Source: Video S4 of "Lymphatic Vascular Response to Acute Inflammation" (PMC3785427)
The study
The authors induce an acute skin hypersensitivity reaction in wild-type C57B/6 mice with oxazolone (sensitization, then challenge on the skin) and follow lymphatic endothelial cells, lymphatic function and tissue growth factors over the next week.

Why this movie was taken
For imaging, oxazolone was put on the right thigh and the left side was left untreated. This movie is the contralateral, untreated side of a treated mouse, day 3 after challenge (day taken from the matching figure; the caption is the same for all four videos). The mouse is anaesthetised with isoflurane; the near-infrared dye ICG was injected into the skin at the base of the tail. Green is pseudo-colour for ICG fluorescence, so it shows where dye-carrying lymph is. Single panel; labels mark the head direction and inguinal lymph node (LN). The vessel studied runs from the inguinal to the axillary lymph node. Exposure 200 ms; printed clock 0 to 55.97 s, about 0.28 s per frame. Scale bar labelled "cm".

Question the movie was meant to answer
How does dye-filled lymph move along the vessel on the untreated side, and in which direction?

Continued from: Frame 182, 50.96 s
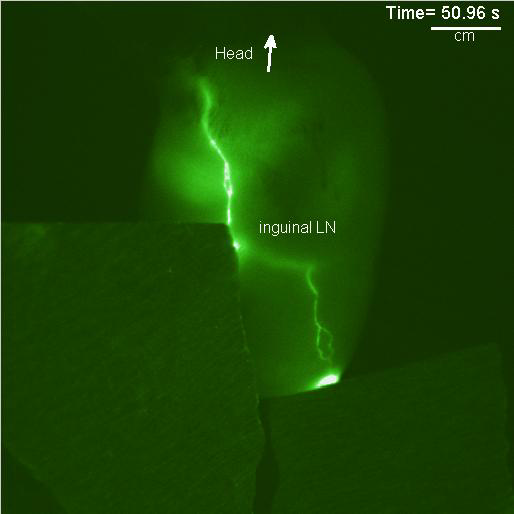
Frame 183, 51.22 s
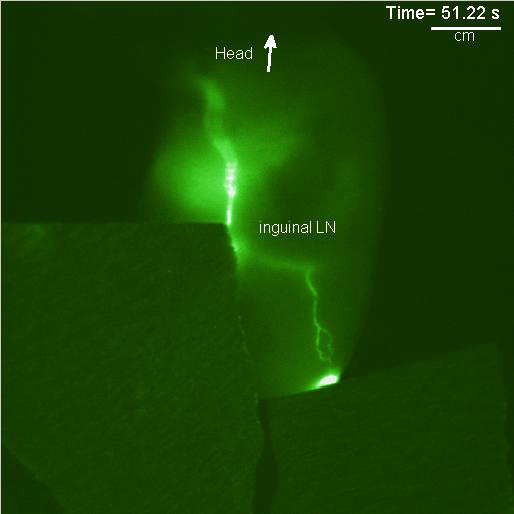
The mouse takes what is probably another breath, about 2.1 s after the one at 49.14 s, while the split segment is still loaded for its seventh stroke. By 51.22 s the oblique and curved stretches smear sideways into a broad, pale band and the flank glow beside them rises. The afferent vessels near the tail base hold still, as expected if the rib cage moves the overlying skin. The apparent widening is therefore motion blur, not lymphangions dilating, and the dim oblique stretch cannot be read as emptying.

ICG still fills the stem above the probable node and the split segment, although blur merges its two channels. The focus at the probable node dims sharply within this single frame. Because it lies at the edge of the opaque cover, it has probably blurred or slipped partly beneath it, rather than discharging lymph. Whether a stroke has begun must wait until the vessel settles.

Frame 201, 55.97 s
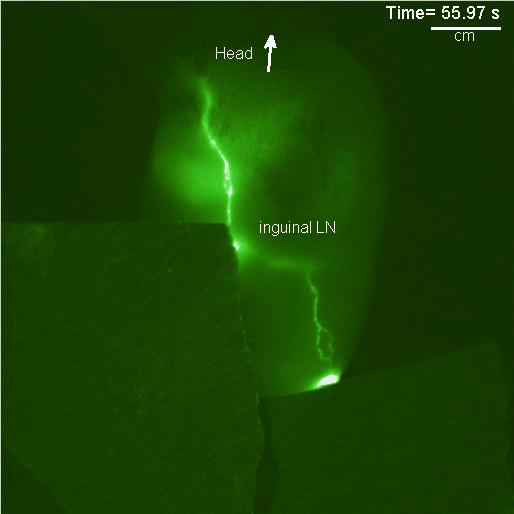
The downstream lymphangions contract first, and only then does the split segment make its seventh whole stroke. When the breath clears at 51.5 s, the curved stretch has lost much of its lymph and empties by about 52.3 s while the axillary end flares, so this packet goes headward. At the same time the oblique stretch fills sharply to its headward end although the split segment is still loading. That gain probably includes lymph pushed back from the curved stretch. By 52.6 s the near oblique stretch is draining while the upper split segment becomes brighter still, before the curved stretch regains any lymph, so some lymph probably moved back once more.

The split segment ejects from about 53.4 s, close to a probable breath and about 8 s after the sixth stroke. By 53.6–54.4 s its channels and the stem are thinner and the curved stretch refills, so lymph again moves headward. This stroke is the least complete: the upper split segment keeps a good share of its load. After another probable breath at 55.19 s, that residue still outlines the channels at 55.97 s.

The probable node's focus was back by 51.5 s, so its dimming was movement. By about 55 s the afferent vessel is beaded near its junction, 13–14 s after the last such beading, supporting its slower pump.

Seven whole strokes from about 7 to 53.4 s give nearly eight per minute. Each split-segment stroke moved lymph headward, but the stretch ahead contracted on its own schedule and did not always push lymph only forward.

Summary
The untreated-side collector works as a chain of self-contracting segments that are only partly coordinated. ICG-labelled lymph fills the split segment headward of the probable inguinal node over about 3–5 s. It then passes within about a second into the oblique stretch and on into the curved stretch toward the axilla. The stem below empties about a second after the split segment, in every cycle.

The movie opens during one ejection of the split segment. Seven whole ones follow, beginning near 7, 15.5, 22.7, 29.9, 37.5, 45.2 and 53.4 s: about every 7.7 s, or nearly eight per minute. The last was the least complete.

The oblique and curved stretches emptied on a less regular schedule, near 4, 16, 24–26, 34–36, 41–43 and 51–53 s. At 16 and 24–26 s this followed straight on from a split-segment stroke; otherwise they held the packet for seconds first. Five of the six emptyings sent a flare to the axillary end. The one at 34–36 s ran tailward from the axillary end without a flare, and those at 41 and 51 s spread both ways from the lower curved stretch.

Probable breaths, about 2 s apart, shifted the flank without abruptly moving lymph. Loaded segments passed through several of them, so intrinsic lymphatic muscle contraction is the likeliest driver, although wall movement was not resolved. The afferent vessel near the tail base pulsed on a slower cycle.

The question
Dye-filled lymph moves in discrete, repeated packets, with net transport from the inguinal toward the axillary end at about 5–7 mm/s during a wave. The best evidence is the ordered loss behind and gain ahead at 3.7–6, 7.05–8.36, 15.5–17.5, 22.7–26.2 and 37.5–38.6 s. The outlined channels at 12.41 s show recharging. At 23.30 s breathing blurs the vessel, so that frame alone shows no transport.

Transport is not strictly one-way. At 33.8–36.5 s the axillary end, curved stretch and far oblique stretch lost lymph in tailward order while the oblique stretch, then the split segment, gained it; at 51–52.6 s part of the lymph probably moved back as well. Refilling from the node side overlaps these gains, so the returned volume is unknown.

The movie answers only partly how effective the pump is: brightness does not give volume or pressure, valves are not visible, and arrival in the axillary node is not seen. It cannot show how inflammation alters pumping.

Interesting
1. Three parts of one route kept different rhythms: the afferent vessel sent packets nodeward beginning near 14, 27.5, 39 and 53.5 s, about every 13 s; the split segment beat every 7.7 s; and the downstream stretch contracted at intervals of about 7–12 s. They may have separate pacemakers with incomplete coupling. Fairly sure of the timings; contraction is inferred. Longer recordings with intensity traces from all three, compared by cross-correlation, would test it.

2. A wave ran backward at 34–36 s, and lymph seemed to go with it. In other studies contraction waves often conduct against flow: a review of earlier work cites 93% retrograde in mouse popliteal collectors (PMC12148206), yet valves should still send lymph forward. A lymphangion spanning the oblique and curved stretches, or a leaky valve between them, could explain the shift. Fairly sure of the order of emptying, less sure of backflow. Imaging labelled valves with tracked dye fronts, while varying outflow pressure, would test it.

3. The two channels of the split segment seem to fill and empty together, leaving beads behind. Electrical coupling through lymphatic muscle may synchronise parallel branches, and the beads may be valve sinuses. Tentative, because the channels are barely resolved. Higher-magnification imaging with a calcium reporter in lymphatic muscle, then valve staining, would test both.

